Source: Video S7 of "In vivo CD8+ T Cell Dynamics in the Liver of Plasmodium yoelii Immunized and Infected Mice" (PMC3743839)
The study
The authors use intravital confocal microscopy of the exposed liver in anaesthetised BALB/c mice to follow CD8+ T cells in naive, sporozoite-immunized and malaria-infected animals.

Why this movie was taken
A mouse was injected with 1-2 million P. yoelii sporozoites (PyXNL-GFP) and immediately given 1 million labelled CD8+ T cells from spleens of mice immunized with radiation-attenuated sporozoites (Py-RAS). The liver was imaged 18 h later. Caption: T cells carry Calcein Red Orange and lie in the sinusoidal space (the liver's small blood vessels); hepatocyte mitochondria are MitoTracker Green (green). The caption calls the T cells blue, but the frames show one red-orange cell, probably the T cell, and blue round bodies, probably Hoechst-stained nuclei as in other movies of the paper; this is uncertain. Single panel, z-stacks over time, 17 frames about 57 s apart; the clock runs from 0 to 15 min 17 s. Scale bar 20 µm. A "Time" colour bar is at lower left.

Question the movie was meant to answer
How do transferred CD8+ T cells behave in the liver, in position and shape, 18 h after infection and transfer?

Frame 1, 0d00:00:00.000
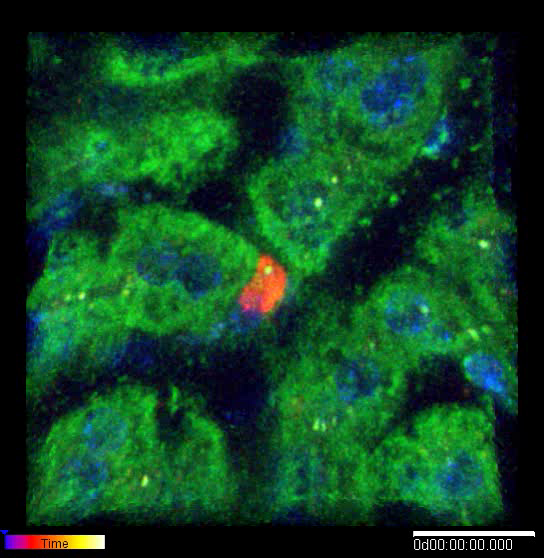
Hepatocytes form plates threaded by sinusoids, the narrow vessels in which a T cell can patrol liver tissue from the blood side. MitoTracker Green fills the mitochondria-rich hepatocyte cytoplasm and leaves the nuclei as dimmer ovals, two in some cells, as is common in liver. The unlabelled channels between plates are the sinusoids, and the small nuclei along their edges probably belong to endothelial or other lining cells.

One cell carries strong Calcein Red Orange, so it is probably a transferred Py-RAS CD8+ T cell; retained calcein suggests an intact membrane. It sits where sinusoids meet, pressed against a binucleate hepatocyte, its narrower end pointing into the tight gap beside the neighbouring hepatocyte. At about 10 µm long it is compact and wedge-shaped, which could reflect crawling polarity, adhesion or simply confinement. Its opposite end overlaps a nuclear signal, either its own nucleus or that of a lining cell.

In other work, sinusoidal CD8+ T cells can recognise antigen on hepatocytes through openings in the endothelium. The movie asks whether this cell patrols, arrests or changes shape. No parasite is identifiable: its GFP would overlap MitoTracker, and the small bright granules may be autofluorescent lysosomes or lipofuscin. Contact here therefore does not show antigen recognition.

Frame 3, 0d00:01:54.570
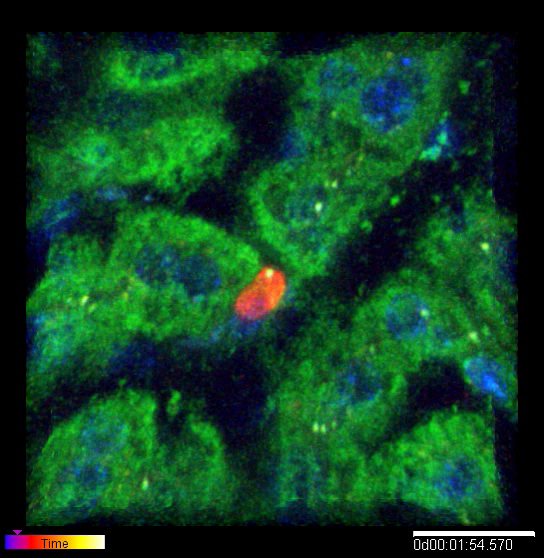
The T cell is remodelling its shape while staying at the same sinusoid junction. It withdraws its narrow end from the gap between the two hepatocytes by about 1.5 µm, all within the first minute, while its opposite end extends about 1 µm along the binucleate hepatocyte, turning the wedge into a smooth, rounded oblong. The hepatocytes and their granules drift much less, so this is cell movement.

Probably actomyosin contraction pulled in the tip while actin-driven protrusion pushed out the other side, as in crawling leukocytes. The body advances only about 0.5 µm per minute. Elsewhere, CD8+ T cells searching malaria-infected livers averaged about 2.5 µm per minute, with wide variation (PMC9580869). This fits probing or slow crawling while attached, though blood flow could also deform the cell. Two minutes cannot establish arrest.

The nucleus at the T cell's extending end does not move with it. The calcein slides further over a nuclear signal that keeps its place beside the hepatocyte, which favours a neighbouring lining cell as its owner.

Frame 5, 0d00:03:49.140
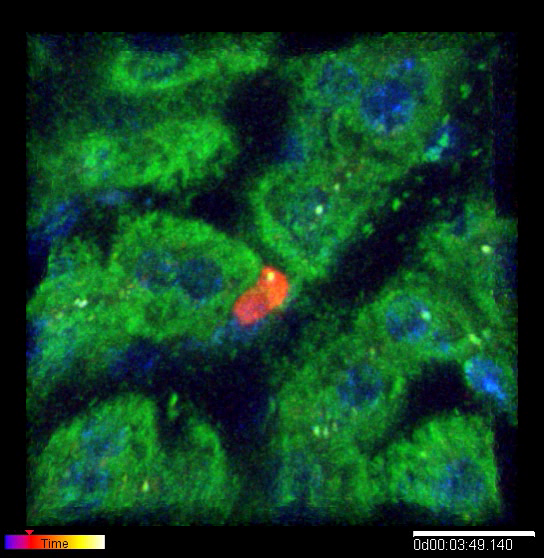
The T cell stays at its junction but changes shape again, from a smooth oblong to two lobes joined by a shallow waist. The indentation faces the binucleate hepatocyte, begins within the first minute and then persists. After allowing for slight tissue drift, the lobe lying along that hepatocyte extends by only about 0.5 µm, while the end near the hepatocyte gap creeps forward by about as much. The cell is therefore mainly remodelling, with very little net travel over nearly four minutes.

The lobe away from the gap is now rounded and lies over much of the nuclear signal. That signal keeps its place and brightness as the lobe advances across it, so it probably belongs to a cell lining the vessel, and the T cell's own nucleus is not identified. A bright granule at the opposite end might be a T cell vesicle or a granule in the tissue beneath. Without a nucleus or a definite organelle to orient by, front and rear cannot be told apart. The waist probably reflects cortical contraction or squeezing along the vessel wall, though two touching cells cannot be excluded.

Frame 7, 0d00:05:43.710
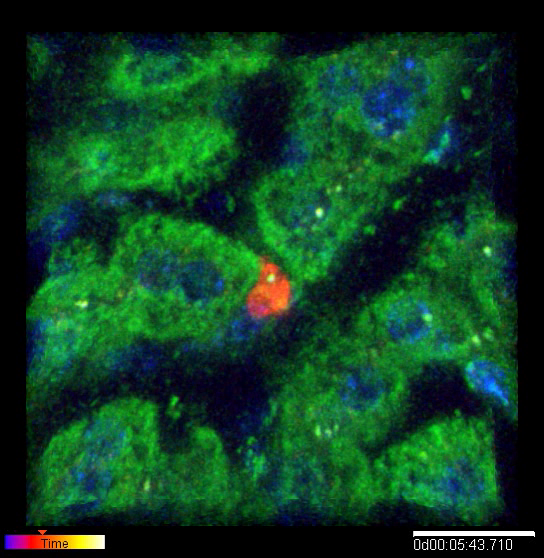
The T cell has reversed its shape change, pulling back the lobe along the binucleate hepatocyte and pushing a narrow tip into the gap between the two hepatocytes. The lobe withdraws a little over 2 µm across both minutes, while the tip advances nearly 2 µm, mostly in the second. Probably cortical contraction drives the retraction and actin polymerisation the tip, though confinement could shape it too. The cell thus probes back and forth from one position, arguing against steady patrol without showing antigen-triggered arrest. As the lobe retreats, the nucleus beneath it stays where it was and is uncovered, as expected of a lining cell.

Other cells now come into view. A granular, MitoTracker-positive body with nuclear signal settles in a sinusoid branch about 25 µm from the T cell within the first minute and lingers, perhaps a leukocyte or Kupffer cell, or tissue shifting into the imaged depth. At the end of the interval, a nuclear signal with a MitoTracker-positive fragment beside it appears in the sinusoid on the other side of the binucleate hepatocyte, perhaps a blood cell. A rounded nucleus about 5 µm wide also appears farther along that vessel, at the edge of the facing hepatocyte.

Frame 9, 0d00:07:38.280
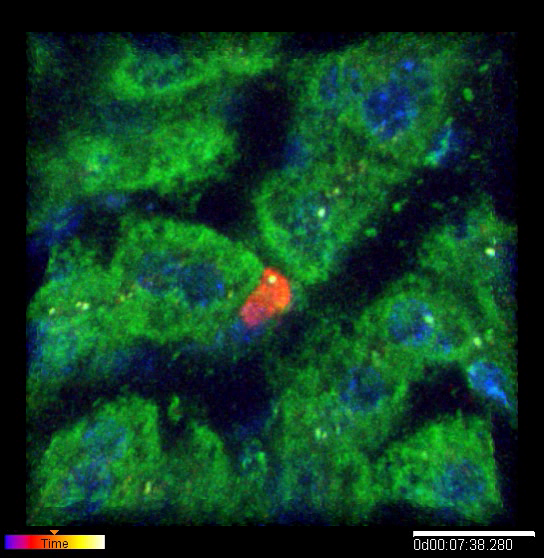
The T cell reverses again. In the first minute it pulls its tip out of the gap between the two hepatocytes by nearly 2 µm and pushes its other lobe about 1.5 µm along the binucleate hepatocyte. In the second minute the lobe holds still while the tip creeps back by about 0.5 µm. Pulling in at one end while extending at the other suggests cytoplasm shifting under cortical contraction and actin-driven protrusion, though flow or pressure could contribute.

The tip has now been in, out, in and out within eight minutes, with little net travel. This strengthens the case for a cell tethered at the junction and probing locally. In other work, LFA-1 binding ICAM-1 helps retain CD8+ T cells in the liver (PMC7527534); the adhesion here is unseen. The extended lobe again covers part of the fixed nucleus, without any nuclear signal moving with it.

The granular body in the neighbouring sinusoid branch stays within about 1 µm while its outline changes, making a cell carried by flow unlikely. By contrast, the nuclear signal beyond the binucleate hepatocyte has gone within a minute, perhaps a blood cell passing through. The rounded nucleus farther along that vessel stays put.

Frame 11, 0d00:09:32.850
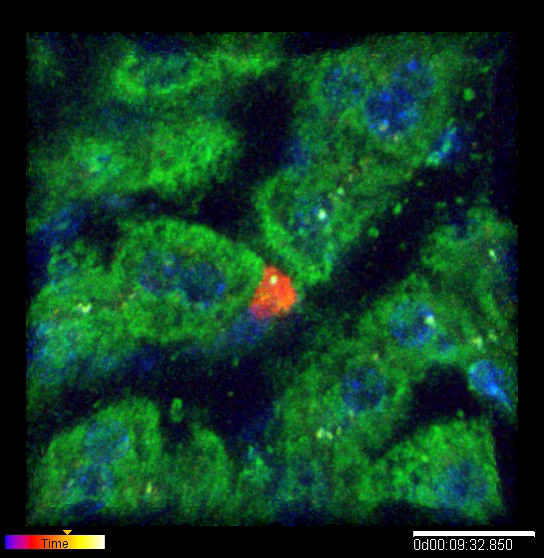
The T cell contracts again without leaving its junction. It draws its lobe back along the binucleate hepatocyte by about 2 µm and becomes a compact wedge, much as it was near 5 min 44 s. In the first minute it does little beyond a slight retreat of the tip. In the second, the lobe withdraws, the tip returns about 1 µm toward the hepatocyte gap, and the flank facing the open sinusoid bulges by roughly 0.5 µm. Cortical contraction behind the lobe probably pushes cytoplasm into both places, although pressure or flow could help. The repeated swings, with little net travel, still fit a tethered, probing cell rather than steady patrol.

The lobe's withdrawal uncovers most of the nucleus along the hepatocyte's vessel edge, with only a corner still overlapping the T cell. Its signal is as strong uncovered as covered. This nucleus probably belongs to a lining cell, perhaps endothelial, and the T cell's own nucleus remains unidentified.

The rounded nucleus by the sinusoid beyond the binucleate hepatocyte now starts to move, shifting about 3 µm in the second minute while the tissue around it stays fixed. It probably belongs to an unlabelled leukocyte crawling along a vessel wall.

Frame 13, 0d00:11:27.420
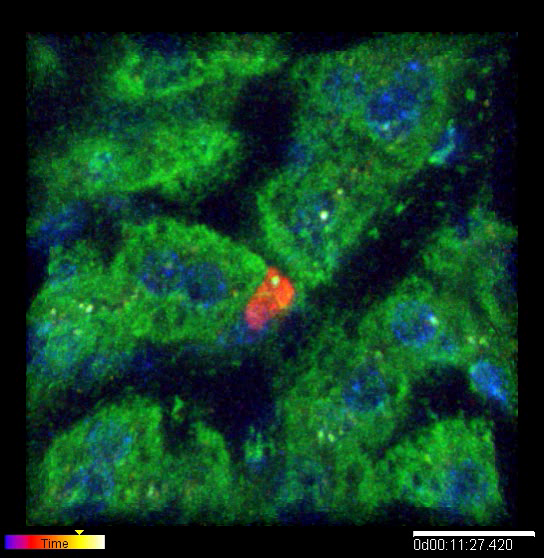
The T cell swings back along the binucleate hepatocyte, then regains its tip while keeping most of that extension. In the first minute it pulls the tip out of the hepatocyte gap by about 1.5 µm and pushes the opposite lobe out by 2 to 2.5 µm. In the second, the tip returns more than 1 µm while the lobe gives back little and rounds up, leaving a longer, two-lobed cell. The ends therefore do not always see-saw. Each probably has its own local actin protrusion and cortical contraction, though pressure or confinement could contribute. The cell body stays within about 2 µm of where it was, so tethered probing still fits best.

The returning lobe again covers part of the stationary nucleus, as it would if sliding over a lining cell. The bright granule is just as stationary, so it too may lie in that cell rather than in the T cell.

The granular body in the neighbouring sinusoid branch begins to move. Its MitoTracker-positive granules shift about 2 µm toward the T cell's junction in the second minute, perhaps a leukocyte starting to crawl or a Kupffer cell reshaping. The rounded nucleus beyond the binucleate hepatocyte travels another 3 to 4 µm, so unlabelled cells here probably do crawl.

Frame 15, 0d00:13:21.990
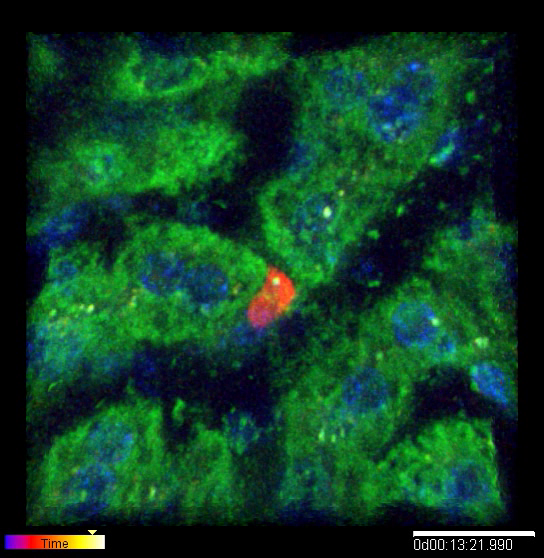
The T cell repeats its probing cycle at the same junction. In the first minute it pulls its tip out of the hepatocyte gap by about 1 µm and smooths into an oblong. In the second it returns the tip and draws back the opposite lobe by only about 0.5 to 1 µm, ending shorter and wedge-shaped with a waist. Its body stays at the junction, so tethered probing, probably through local actin protrusion and cortical contraction, still fits. The nucleus under the lobe again stays still.

The granular body in the neighbouring sinusoid branch now travels about 4 µm toward the T cell's junction and against the hepatocyte plate, at roughly 2 µm per minute, while nearby hepatocyte granules stay fixed. MitoTracker and nuclear signal move together, so it is probably a crawling leukocyte, though a Kupffer cell changing shape or depth could look similar. The T cell's lack of travel is therefore probably not shared by every cell in these sinusoids. The rounded nucleus beyond the binucleate hepatocyte covers another 2 µm at most and slows.

At the end of the interval another nuclear signal with MitoTracker-positive granules appears in the sinusoid on the other side of the binucleate hepatocyte, probably a further blood cell or leukocyte entering.

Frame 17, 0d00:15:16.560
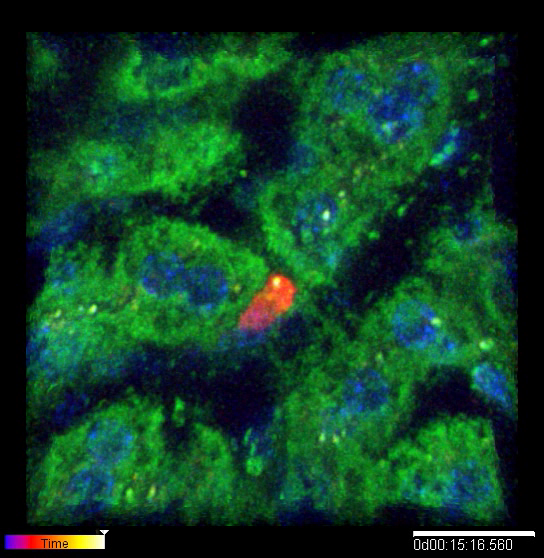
The T cell ends the movie in another probing swing without leaving its junction. In the first minute it pulls its tip out of the hepatocyte gap by about 1 µm. Its opposite lobe extends steadily over both minutes, by about 1.5 µm in all, along the binucleate hepatocyte, leaving a longer, tapered cell. Over 15 minutes the cell has therefore remodelled actively while its centre ends less than 1 µm from its start, probably through local protrusion and contraction around a held attachment. That fits a live, tethered cell, but one cell without an identifiable parasite cannot show that antigen held it there.

The granular body in the neighbouring sinusoid branch comes away from the hepatocyte plate by 2 to 3 µm, then turns back and moves about 3.5 µm away from the T cell's junction. Its MitoTracker signal gathers into a compact patch beside a dim nuclear signal. This back-and-forth path fits a searching leukocyte better than one carried by blood, although a change in depth could contribute.

On the other side of the binucleate hepatocyte, nuclear signal and granules spread along the sinusoid in the first minute and shrink to a small patch by the vessel wall in the second, probably one or more leukocytes moving through.

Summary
Liver sinusoids bring circulating CD8+ T cells close to hepatocytes, separated by a thin, open endothelium. Here one calcein-retaining cell, probably the transferred T cell, stays at a sinusoid junction beside a binucleate hepatocyte for all 15 min 17 s. It remodels throughout: wedge-shaped at 0 min, two-lobed by 3 min 49 s, with its tip back in the gap between hepatocytes by 5 min 44 s. It then swings repeatedly, ending long and tapered at 15 min 17 s. The larger swings move each end about 1 to 2.5 µm, sometimes independently, probably through local actin protrusion and cortical contraction around a held attachment, though pressure or flow could contribute. After allowing for tissue drift, its centre ends less than 1 µm from its start.

Hepatocytes keep their arrangement and MitoTracker labelling. Unlabelled cells move around the T cell. A granular, MitoTracker-positive body appears in a neighbouring sinusoid branch by 4 min 46 s, moves about 6 µm toward the T cell's junction between 10 min 30 s and 13 min 22 s, then turns back. A rounded nucleus near another sinusoid travels 8 to 9 µm between 8 min 36 s and 12 min 25 s. In the sinusoid beyond the binucleate hepatocyte, nuclear signals come and go at 5 min 44 s and after 13 min 22 s.

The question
The movie answers this partly. This cell stays in one place and changes shape continually: compact at 0 min, two-lobed at 3 min 49 s and 11 min 27 s, wedge-shaped at 9 min 33 s, and tapered at 15 min 17 s. That fits local probing while tethered, rather than patrol or passive carriage by blood. Its lack of travel is probably not general to these vessels, because unlabelled cells nearby move at about 2 µm per minute.

The movie cannot show how transferred T cells behave in general, or why this one stays. It follows one cell for 15 minutes at 18 h, without a comparison animal, an identifiable parasite or an adhesion marker. The cell's identity also rests on a dye label that conflicts with the caption.

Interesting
1. From 5 min 44 s to 14 min 19 s the T cell's tip alternates between advanced and withdrawn in successive frames, by about 0.5 to 2 µm, while nearby hepatocytes hold still to within 0.1 µm. This could be surface scanning or failed attempts to crawl. I am confident of the shape changes, but frames 57 s apart cannot give their true rhythm, which may be faster. Faster imaging of Lifeact-labelled T cells, with LFA-1 or ICAM-1 blockade, would test this.

2. The nucleus overlapping the T cell's lobe is probably not its own. It keeps its place and brightness whether the lobe covers it or withdraws, so it fits a lining cell. The bright granule near the tip is equally fixed and may also lie in the tissue. No nuclear signal clearly travels with the T cell, whereas the calcein-labelled T cell in the paper's other 18 h recording shows one, so its nucleus may be unstained here or the cell identity may need checking. Confidence is high that the nucleus is stationary and moderate on its owner. Membrane and nuclear labels with finer z-sections would decide.

3. The granular body crawls out and back, and a rounded nucleus travels along a vessel, so cells sharing these sinusoids probably differ in motility. They may be leukocytes, or a Kupffer cell in the first case, with good confidence in movement and low confidence in identity. F4/80, Ly6G and CD45 labelling with volumetric tracking would help.

